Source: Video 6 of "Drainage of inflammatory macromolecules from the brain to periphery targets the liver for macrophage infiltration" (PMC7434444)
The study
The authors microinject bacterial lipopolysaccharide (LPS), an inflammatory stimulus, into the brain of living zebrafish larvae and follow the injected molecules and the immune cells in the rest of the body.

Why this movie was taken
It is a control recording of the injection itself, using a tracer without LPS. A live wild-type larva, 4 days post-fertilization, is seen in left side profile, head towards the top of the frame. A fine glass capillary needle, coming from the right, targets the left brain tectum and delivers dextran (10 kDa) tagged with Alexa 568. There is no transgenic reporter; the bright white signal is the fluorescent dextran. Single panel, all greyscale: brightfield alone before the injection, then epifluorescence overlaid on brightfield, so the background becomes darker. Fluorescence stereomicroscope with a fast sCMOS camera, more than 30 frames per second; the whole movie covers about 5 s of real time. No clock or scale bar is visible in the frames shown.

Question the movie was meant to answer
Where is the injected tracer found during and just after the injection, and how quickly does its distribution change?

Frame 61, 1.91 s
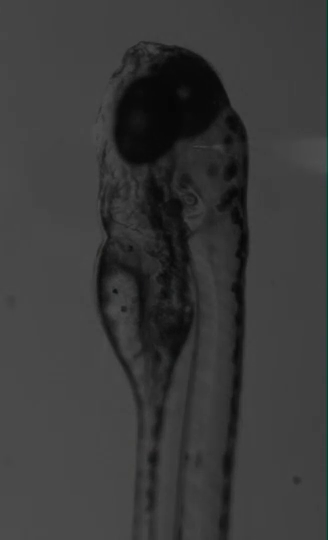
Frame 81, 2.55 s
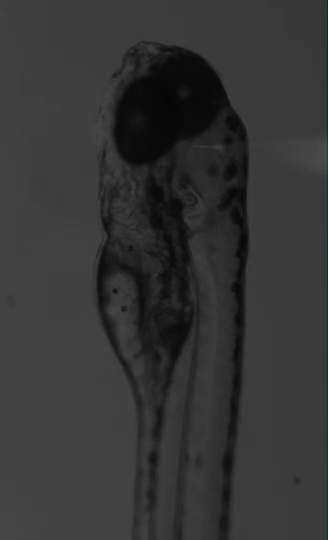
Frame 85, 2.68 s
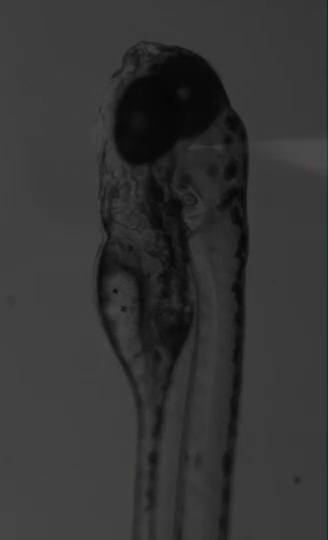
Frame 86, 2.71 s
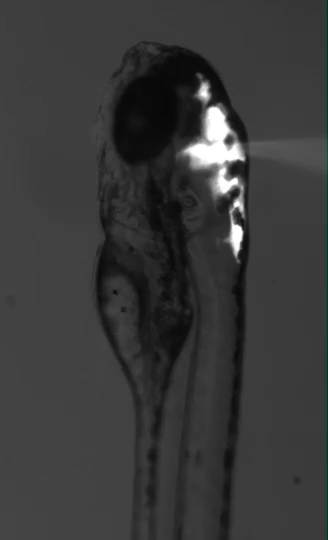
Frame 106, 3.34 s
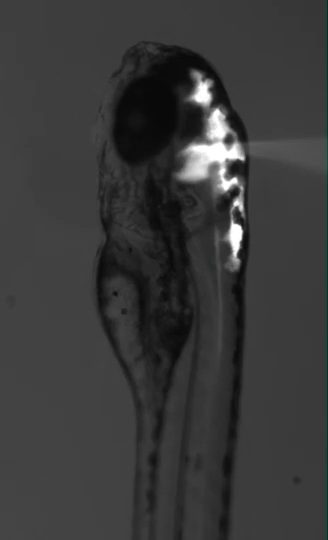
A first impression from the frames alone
An injection aimed at the tectum fills a ventricle-like pattern from forebrain to hindbrain within one frame interval. Seen: in frame 85 dextran is confined to the needle and a small blunt patch at its tip. In frame 86 it spans forebrain, midbrain and dorsal hindbrain, with little head displacement. Known: diffusion of a 10 kDa dextran covers only micrometres in one such interval. Inference: the injection is effectively intraventricular, driven by bulk flow through low-resistance cavities and not held in tectal tissue. Caregivers of the method would need to treat any molecule injected this way as a whole-brain and CSF dose. The single-frame jump also leaves the order of filling unresolved and could hide dropped frames or an edit.

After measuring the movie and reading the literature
Brain injection floods the ventricles almost at once
In one filmed fish larva, dye injected towards one part of the brain appears between one video frame and the next in a pattern matching the brain's fluid-filled cavities, which the authors themselves report as rapid filling of the ventricles.

What counts against the claim comes first. There are no raw timestamps, this is one injection in one fish, and the body's texture, away from the main dye, also steps at frames 85-86 and does not return (belly 7.2 against an earlier maximum of 2.1). So 'between two consecutive frames of the file' is shown; 'within one real frame interval' is not.

Biology: the larval zebrafish brain surrounds a chain of connected, fluid-filled ventricles, and a nanolitre from a pneumatic injector has an easy path through them. The tracer is essentially only in the needle in frame 85; in frame 86 it forms a lobed band from between the eyes to the dorsal hindbrain. Pixels above 150 go from 0 to 2733, and the lit area is already 81-89% of its later value across gain thresholds from 10 to 80. Lamp level is constant.

The 'blunt patch' is most likely the needle's tip lumen, visible from frame 1. The event also has an onset and a tail: shaft dye brightens in frame 85, and the forebrain patch, midbrain lobe and central canal keep filling after 86. That places the release shortly before frame 86. It does not exclude missing frames before release, for which the shaft signal in frame 85 is the only evidence. The clock is also uncertain: a 6-frame heart-region rhythm would mean 5.3 Hz, but that measurement is weak.

Bulk flow through ventricles is the best reading, about 90% for this fish. Diffusion is far too slow (established knowledge), the pattern matches structures the authors label, the canal fills next, and confocal sections of other fish hours later show LPS in the hindbrain ventricle and spinal canal. Depth, tip position and whether dye broke through from tectum are untested. Video 7 agrees on pattern (1 of 1 opened) but cannot test speed.

The source paper already says this. The Video 6 legend reports rapid ventricle filling and then the central canal; the Results call the method comparable to intracerebroventricular injection; Fig 2c and figure supplement 3 plot rapid hindbrain-ventricle filling. A ventricle-injection protocol explains that pressure and needle position determine forebrain filling (PMC2791086).

One leftover: LPS reaches the telencephalic ventricle at about 2.5 minutes in the paper, while an anterior pool is bright here in frame 86. With one fish and an unidentified pool, placement or pressure is enough to explain it. The finding is real, its reading is supported, and it is already reported.

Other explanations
1. Edit, dropped frames or stretched interval at 85-86. For: body texture steps and does not return; the clock is doubtful, since heart-region self-similarity repeats every 6 frames before injection, which at 31.6 fps is 5.3 Hz, faster than I expect at 4 dpf. Against: shaft dye brightening over 84-85-86, flat lamp, sub-pixel shift, filling still early after the jump. About 40% for some gap; about 10% for a gap long enough to change 'fast', and even then ventricular bulk flow would stand.
2. Dye under skin, in meninges or leaking along the needle. Against: deep lobes, central-canal filling, match to authors' labels and sections. Some contribution possible; about 8% as the main site.
3. A tissue bolus that then breaks into the ventricle. The authors say so for LPS and Fig 2d shows a focal spot at 4 s. Not seen here, but could be faster than the interval. About 25%, compatible with bulk flow.
4. Lamp or shutter switch revealing dye already present. Against: lamp flat, needle glow visible before 86, pattern growing after. Under 3%.

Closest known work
Nearest: PMC7434444 (source, opened): same result in words and, for LPS, in plots; left over is only the frame-by-frame description of Video 6, which I count as detail, not novelty.
PMC2791086 (Zebrafish Brain Ventricle Injection, opened, matched passages only): Texas-Red dextran into the embryonic hindbrain ventricle; forebrain filling depends on pressure and how far anterior the needle is, and one can inject through the midbrain-hindbrain boundary. Same: dextran fills connected ventricles under pressure. Differs: deliberately ventricular, embryos, no timing.
PMC4915066 (opened, matched passages only): native CSF movement between ventricles at 27-54 hpf by photoconverted Kaede. Differs: not injection-driven.
PMC11772950 (habenula microinjection, opened, keyword passages only): passages returned did not discuss ventricular spread.
PMC6989091, PMC12344991: search hits only, not opened.

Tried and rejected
Heart-phase continuity across 85-86: not usable. The 6-frame rhythm is disturbed after frame 86 (neighbour-frame correlation 0.54 against 0.02-0.05), but yolk and trunk controls vary as much as the heart then and whole missed beats would be invisible; no cardiac slowing is claimed. In the first spectral test the heart peak moved between 6.0, 3.0 and 5.8 frames by window and the yolk control gave 5.6, so the 5.3 Hz clock argument is itself weak.
Body-texture continuity: came out against strict continuity; probability lowered.
My earlier argument that a long gap would have let the canal fill first: withdrawn, as it covers only a gap after release.
Canal front speed (about 11 px per frame) not used as velocity; clipped intensity not used as dose.

